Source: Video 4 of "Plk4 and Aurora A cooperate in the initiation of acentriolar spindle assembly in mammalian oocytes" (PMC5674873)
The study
The authors film mouse oocytes, which lack centrioles, as they resume meiosis I after prophase arrest. They use small-molecule inhibitors and mutant proteins to test what the kinases Aurora A and Plk4 and the small GTPase Ran do in early spindle formation.

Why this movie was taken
It combines kinase inhibition with altered Ran. Oocytes were injected with mRNAs for EGFP-EB3 (growing microtubule ends; inverted, black/grey) and histone H2B-mRFP (chromosomes, red). The Ran mutants are also mRFP-tagged, so may add to the red. Nine panels: rows are control, 1 µM Aurora A inhibitor 1 (AurA Inh1) and 2 µM centrinone (Plk4 inhibitor); columns are no Ran mutant, constitutively active Ran (Q69L) and dominant-negative Ran (T24N). Clock in hours:minutes, 00:00 to 02:00; 00:00 is nuclear envelope breakdown, set when EB3 signal first appears inside the nucleus. Images were taken every 15 min (20 planes, 3 µm apart). No scale bar visible.

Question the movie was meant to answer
How do the microtubule signal and the chromosomes change over these two hours in each panel, and do the panels differ with kinase inhibitor, Ran mutant or both?

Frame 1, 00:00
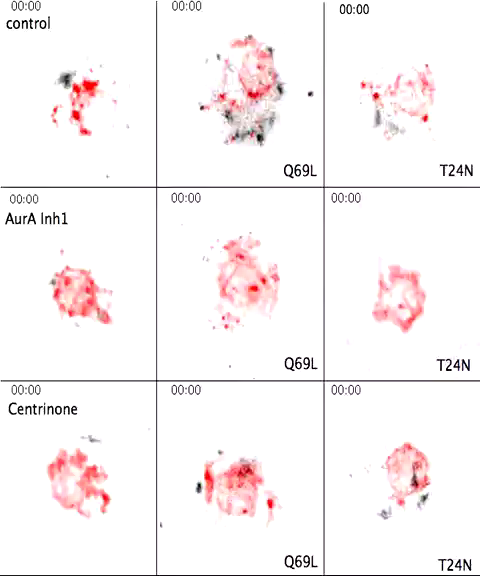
Each mouse oocyte here is leaving prophase arrest and must build a meiosis I spindle without centrioles. From other work, acentriolar microtubule-organizing centres (MTOCs) near the nucleus supply many of the early microtubules, with Aurora A and probably Plk4 promoting their activity. RanGTP, generated at chromatin, releases assembly factors from importins, so microtubules form and are stabilised around chromosomes. Blocking a kinase while locking Ran on (Q69L) or disrupting its activation (T24N) tests whether one pathway can replace the other.

At nuclear envelope breakdown the chromosomes are still spread through the former nuclear region, and no oocyte has a spindle. In the control, growing microtubules marked by EB3 cluster in one compact focus beside the chromosomes, consistent with an MTOC. Q69L alone already shows far more EB3, in several foci and a broad patch beside the chromatin, while T24N alone has only faint patches. The Aurora A-inhibited oocytes have almost no EB3, even with Q69L; the centrinone-treated ones keep small foci at or near the chromatin, so some nucleation probably survives Plk4 inhibition. These are single oocytes at onset, so the differences are provisional. Ran-mRFP may contribute to the diffuse chromosome-channel signal in the mutant panels.

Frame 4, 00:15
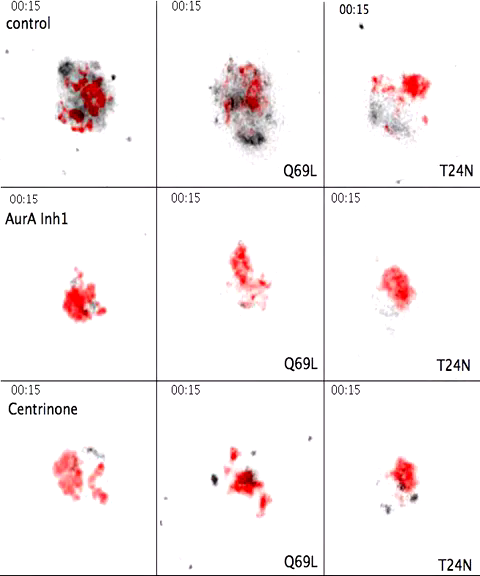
Within 15 minutes of envelope breakdown, the control oocyte goes from one main MTOC-like focus to a microtubule mass filling the chromosome region. EB3 now surrounds and runs between the chromosomes, with denser foci inside it, probably because MTOC nucleation and RanGTP-driven assembly near chromatin reinforce each other. Q69L alone forms a similar mass, with dense foci among the chromosomes and at one edge, so its early lead has narrowed. T24N alone makes only a weak, diffuse patch, largely to one side of the main chromosome clump.

Neither inhibitor allows this expansion. Aurora A-inhibited oocytes have only traces of EB3, and Q69L has not restored it; centrinone-treated oocytes keep small, separate foci, and with Q69L one overlaps the chromatin. Active Ran therefore does not yet replace either kinase. In most inhibited oocytes the chromatin has nonetheless drawn into tighter masses, so this early gathering needs little microtubule growth; condensation or actin may contribute.

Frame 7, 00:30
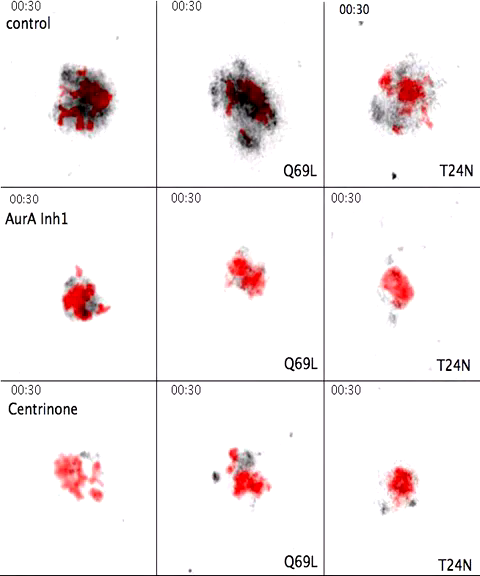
Microtubule assembly is now concentrating around the chromosomes in the uninhibited oocytes. In the control, EB3 is densest at the centre, between and over the chromosomes, as expected if chromatin-generated RanGTP favours growth there and MTOC material is drawn inward. Q69L alone goes further, with intense EB3 over the main chromosome mass and a second focus around an outlying chromosome. T24N alone is catching up: its weak EB3 now surrounds the chromosomes, suggesting that disturbing Ran activation slows and weakens assembly without abolishing it.

The Aurora A-inhibited oocyte without a Ran mutant gains modest patches at its chromatin surface, so inhibition leaves some growth. Adding Q69L does not increase it, although the straggling chromatin gathers into a two-lobed mass. With centrinone, Q69L accompanies a broader EB3 patch beside the chromosomes, perhaps a slight Ran-driven boost, while the other two oocytes keep only small foci. Neither inhibited row approaches control assembly, even with active Ran.

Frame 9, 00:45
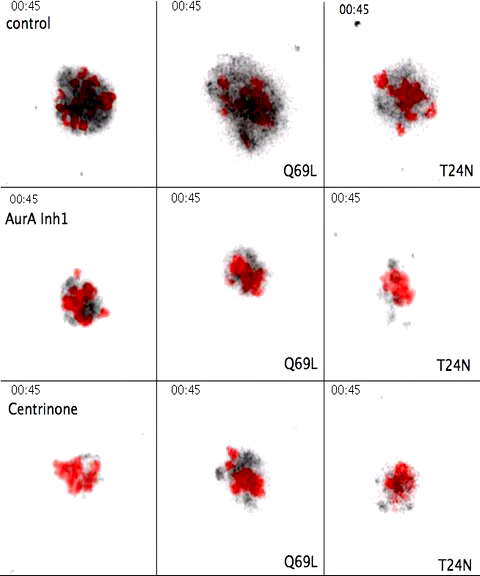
The uninhibited oocytes are merging their microtubules into a single rounded mass, an early step before any bipolar spindle. In the control, EB3 stays densest at the centre while separate chromosome clumps show around the rim; growing microtubules are probably prising the chromosomes apart and outward. In other mouse oocytes chromosomes also separate within an hour of envelope breakdown, which needs an apolar microtubule mass, whereas the prometaphase belt begins at about two hours (PMC4501430). Q69L alone has absorbed its outlying focus into a larger, more diffuse array, so excess active Ran probably extends assembly farther from chromatin. T24N alone now overlaps its main chromosome mass with EB3 but remains weaker, with about half the control's signal.

The Aurora A inhibitor alone roughly doubles its EB3, and with Q69L a clear halo has appeared around the chromatin. The Q69L oocyte has only caught up with the inhibitor alone, so this growth need not be an effect of Ran; with T24N, small EB3 tufts sit on opposite sides. Centrinone with Q69L gains patches on several chromatin sides, whereas centrinone alone keeps only traces as its scattered chromatin gathers together. Centrinone with T24N also gains faint EB3 over the chromatin, so late growth is not unique to active Ran.

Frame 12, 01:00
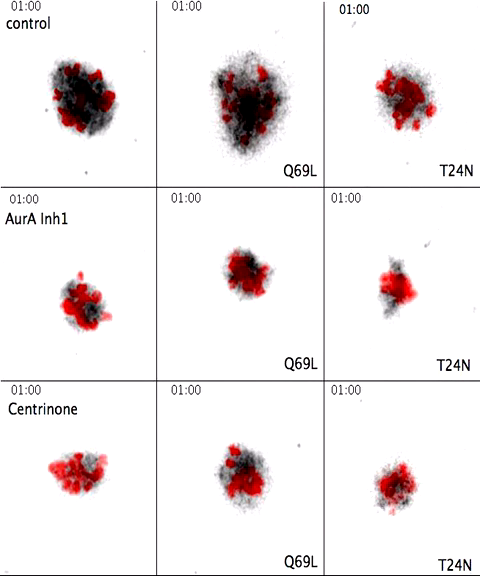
The control oocyte is turning its microtubule mass inside out relative to its chromosomes: EB3 deepens in the middle while most chromosome clumps now sit around the rim, supporting the outward movement suggested earlier. In other mouse oocytes the kinesin KIF11 then sorts microtubules within such a sphere, letting chromosomes travel over its surface toward an equator (PMC12457643); here no axis shows yet, and what moves the chromosomes is not reported. Q69L alone now does the same, its central chromosome mass opening into separate clumps around a dense EB3 core. T24N alone keeps most chromosomes clumped centrally under weak EB3, so its array may be too sparse to spread them.

The inhibited oocytes gain microtubules only slowly. EB3 becomes denser beside and over chromatin in Aurora A inhibition with Q69L, and centrinone with Q69L merges its patches into a broader halo, so active Ran may help modestly. Yet centrinone alone also gains a patch within its chromatin, and Aurora A inhibition with T24N strengthens tufts on opposite sides of its chromosomes, which need not be true poles. Aurora A inhibition alone barely changes. None has cleared its chromosomes to the rim around a dense core.

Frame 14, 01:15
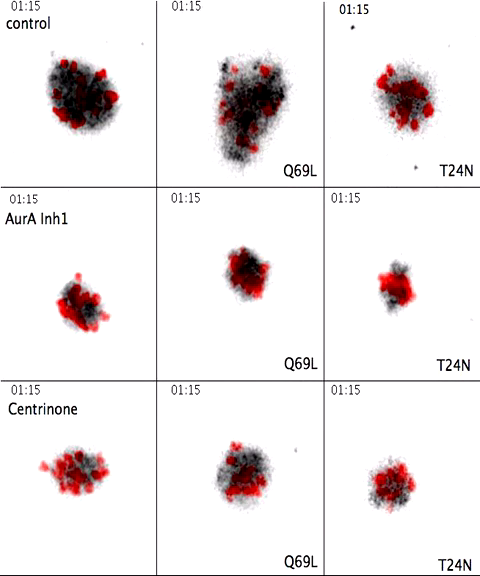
The control's microtubule ball is now rounder and still dense with EB3, its chromosome clumps held mostly at the rim, with no bipolar axis yet. Q69L alone has spread into an irregular, lobed array: EB3 extends well past the chromosomes at one end, small foci sit at the opposite edge, and the chromosomes are scattered further. Active Ran probably supports growth far from chromatin without organising it. T24N alone stays weak, though its central chromosomes are loosening slightly.

The two kinase inhibitors are beginning to diverge. With centrinone alone, EB3 now spreads through and around the chromatin as it separates into distinct clumps, and centrinone with Q69L rounds into a broader array, so Plk4 inhibition looks more like a delay than a block. Aurora A-inhibited chromatin remains compact; Q69L gives denser EB3 over it but little expansion. With Aurora A inhibited and T24N present, EB3 still rises by about a quarter, but the opposing tufts reach less far out while signal builds over the chromatin. Microtubules there are drawing in, or newly growing, at the chromosomes, which weakens the case that the tufts are forming poles.

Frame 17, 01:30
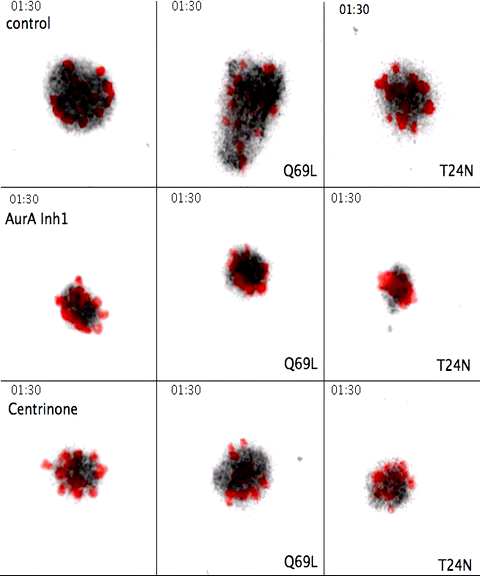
Chromosome spreading is now under way in T24N alone: its central mass has broken into separate clumps around a denser EB3 core, as the control did about half an hour earlier. Its EB3 has risen by about half since 01:00, so a sparse array may be what held spreading back; disturbed Ran activation acts here as a delay. The control itself barely changes, holding its chromosomes mainly around a round ball with no bipolar axis. Q69L alone elongates into a tapering array, densest at its broad end, with chromosomes strung into the narrow tip. That lopsided shape is not evidence of two poles.

Under Aurora A inhibition, Q69L now gives a dense EB3 core with chromatin around much of its edge, a small version of the control layout. Active Ran therefore probably promotes assembly but not normal expansion. The inhibitor alone keeps its small size but its centre darkens, so growth there is slow rather than stopped. With T24N the opposing tufts shrink as EB3 gathers over the still compact chromatin. Centrinone-treated chromosomes separate further around central EB3, and Q69L enlarges and darkens that core; with T24N, EB3 strengthens but the chromosomes remain clustered.

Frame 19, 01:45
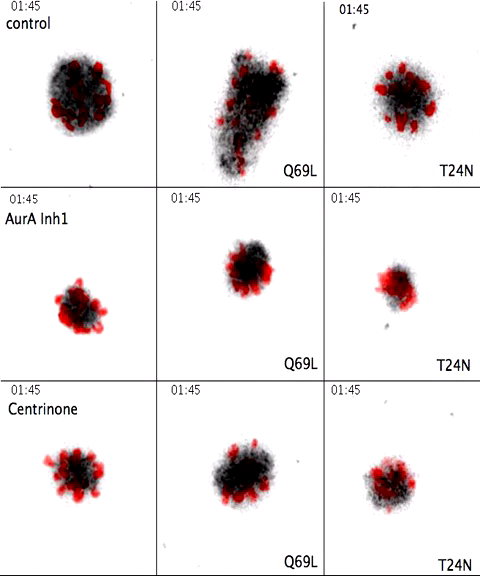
Chromosome clearance to the rim now succeeds without full Plk4 activity. With centrinone alone, the chromosomes form a ring of separate clumps around a dense EB3 core, a smaller version of the control layout, supporting delay and reduced scale rather than a block. T24N alone completes the same rearrangement around a darker, slightly broader array. With centrinone plus Q69L, the core darkens and becomes oval, its chromosomes mostly along the edges; this may be early elongation, but EB3 resolves no poles. Centrinone with T24N keeps its chromosomes clustered although its EB3 is only about a tenth below that of centrinone alone, so disturbing Ran here seems to hold back chromosome clearance more than microtubule assembly.

Under Aurora A inhibition, Q69L now drives a dense EB3 lobe out beyond the chromatin on one side, so active Ran adds microtubules but not balanced expansion. The other two Aurora A-inhibited oocytes barely change. The control stays a round ball, and Q69L alone keeps its lopsided taper, with EB3 denser at the broad end.

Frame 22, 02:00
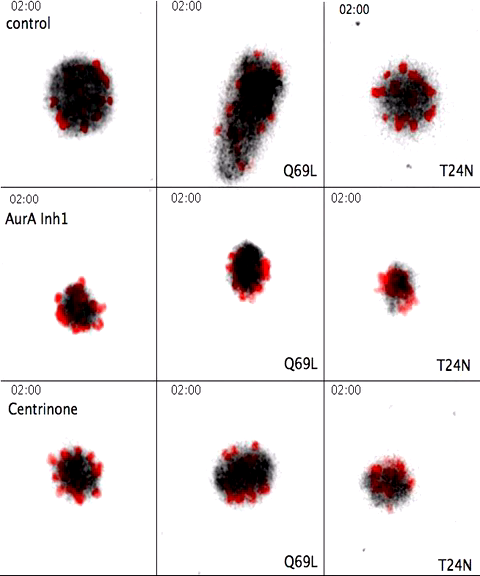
Microtubules are condensing into dense cores even in the slowest oocytes at two hours. With Aurora A inhibited, Q69L has tightened its array into a dense oval with chromosomes along its flanks. The array shrinks as it darkens, with no clear gain in total EB3, and still sticks out past the chromosomes at the end where the lobe formed; this may be elongation beginning, but it remains one-sided. It is also much smaller than the control's, so Ran probably restores nucleation or stabilisation near chromatin better than the expansion that Aurora A supports. The inhibitor alone now has a darker core with chromosome clumps around much of its edge. With T24N, EB3 rises and collects into one dark patch over the chromatin, replacing two tufts as the main site, while the chromosomes stay largely clustered.

Centrinone with Q69L keeps a broad oval with chromosomes on opposite sides, while centrinone alone has a darker core inside its chromosome ring and centrinone with T24N gains EB3 but remains clustered. The control ball gains EB3 but stays round. Q69L alone fills in its tapered array without losing its asymmetry, and T24N alone holds its ring around a core that has barely changed. No oocyte shows resolved poles. Single oocytes and saturated EB3 limit finer ranking.

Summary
Mouse oocytes build the meiosis I spindle without centrioles, from MTOC-like foci and chromatin-driven, Ran-dependent assembly. At 00:00, control EB3 sat in one main focus beside scattered chromosomes. It filled the chromosome region by 00:15 and became a round ball, with most chromosome clumps moving to its rim from about 00:45 to 01:15. Active Ran alone began with more EB3, then made an extended, lopsided array from 01:15. T24N alone was weaker and about half an hour late, but ringed its chromosomes by 01:45.

Both inhibitors limited EB3 to small patches for the first 30 minutes, at most about a fifth of the control signal. Centrinone then allowed slow recovery to a small ring by 01:45. Aurora A inhibition kept arrays smallest, yet growth continued: the inhibitor alone had a dense core with chromosome clumps at its edge by 02:00. Q69L produced dense ovals under either inhibitor by 02:00; the one with Aurora A inhibited still projected past its chromosomes at one end. No array showed resolved bipolar poles.

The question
The movie answers partly. Microtubule signal rises in every panel, and panels differ with both inhibitor and Ran mutant. At 00:30, both inhibitors strongly reduce EB3 and Q69L barely helps. From 01:00 to 02:00, Q69L raises EB3 under both inhibitors, by about 1.2- to 1.4-fold with Aurora A inhibited, in a dense array that stays small, and about 1.6- to 2.2-fold with centrinone, in a broader one. At 02:00 these reach about 0.4 and 0.6 of the control signal. T24N alone delays assembly without blocking it, in keeping with reports that altering RanGTP does not prevent the first meiotic spindle (PMC2556383). With either inhibitor, T24N leaves chromosomes more clustered through 02:00, but lowers late EB3 clearly only under Aurora A inhibition. Active Ran thus partly compensates for kinase loss, late and without control-like size. One oocyte per condition, saturated EB3, an assumed common scale and no bipolar stage prevent firm ranking or judgement of final spindles. In the paper's Video 1, centrinone-treated EB3 reached about half its control by 00:45, so the oocyte here may be a slow example.

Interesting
1. Inhibited chromatin gathers by 00:15–00:30 with few growing microtubules. Human and pig oocytes cluster chromosomes with actin before a delayed spindle, whereas mouse oocytes assemble quickly and normally do not (PMC10014578); delaying assembly may expose a similar process. Condensation is an alternative. The gathering is fairly certain, its cause is not; EB3 misses non-growing microtubules. Test with nocodazole, actin depolymerisation and tubulin labelling.

2. Q69L spreads microtubules and chromosomes into a long, tapered array when the kinases are active, but gives compact ovals under either inhibitor. Kinase-dependent MTOC activity may set how far excess Ran-driven assembly reaches. Confidence is low to moderate, since each is one oocyte, initial chromatin layout differed, and the control in Video 3 was also elongated early. Test by replicating with graded inhibitor doses and imaging pericentrin.

3. T24N alone and centrinone alone both form a chromosome ring around a dense core, with only about two thirds and two fifths of the control EB3 signal. Centrinone with T24N has nearly as much EB3 as centrinone alone but does not clear its chromosomes. Clearing may therefore depend on motors or microtubule organisation more than on total microtubules. Confidence is moderate for the rings and low for the mechanism. Test by measuring chromosome radius against unsaturated EB3 while inhibiting kinesin-5 or chromokinesins.

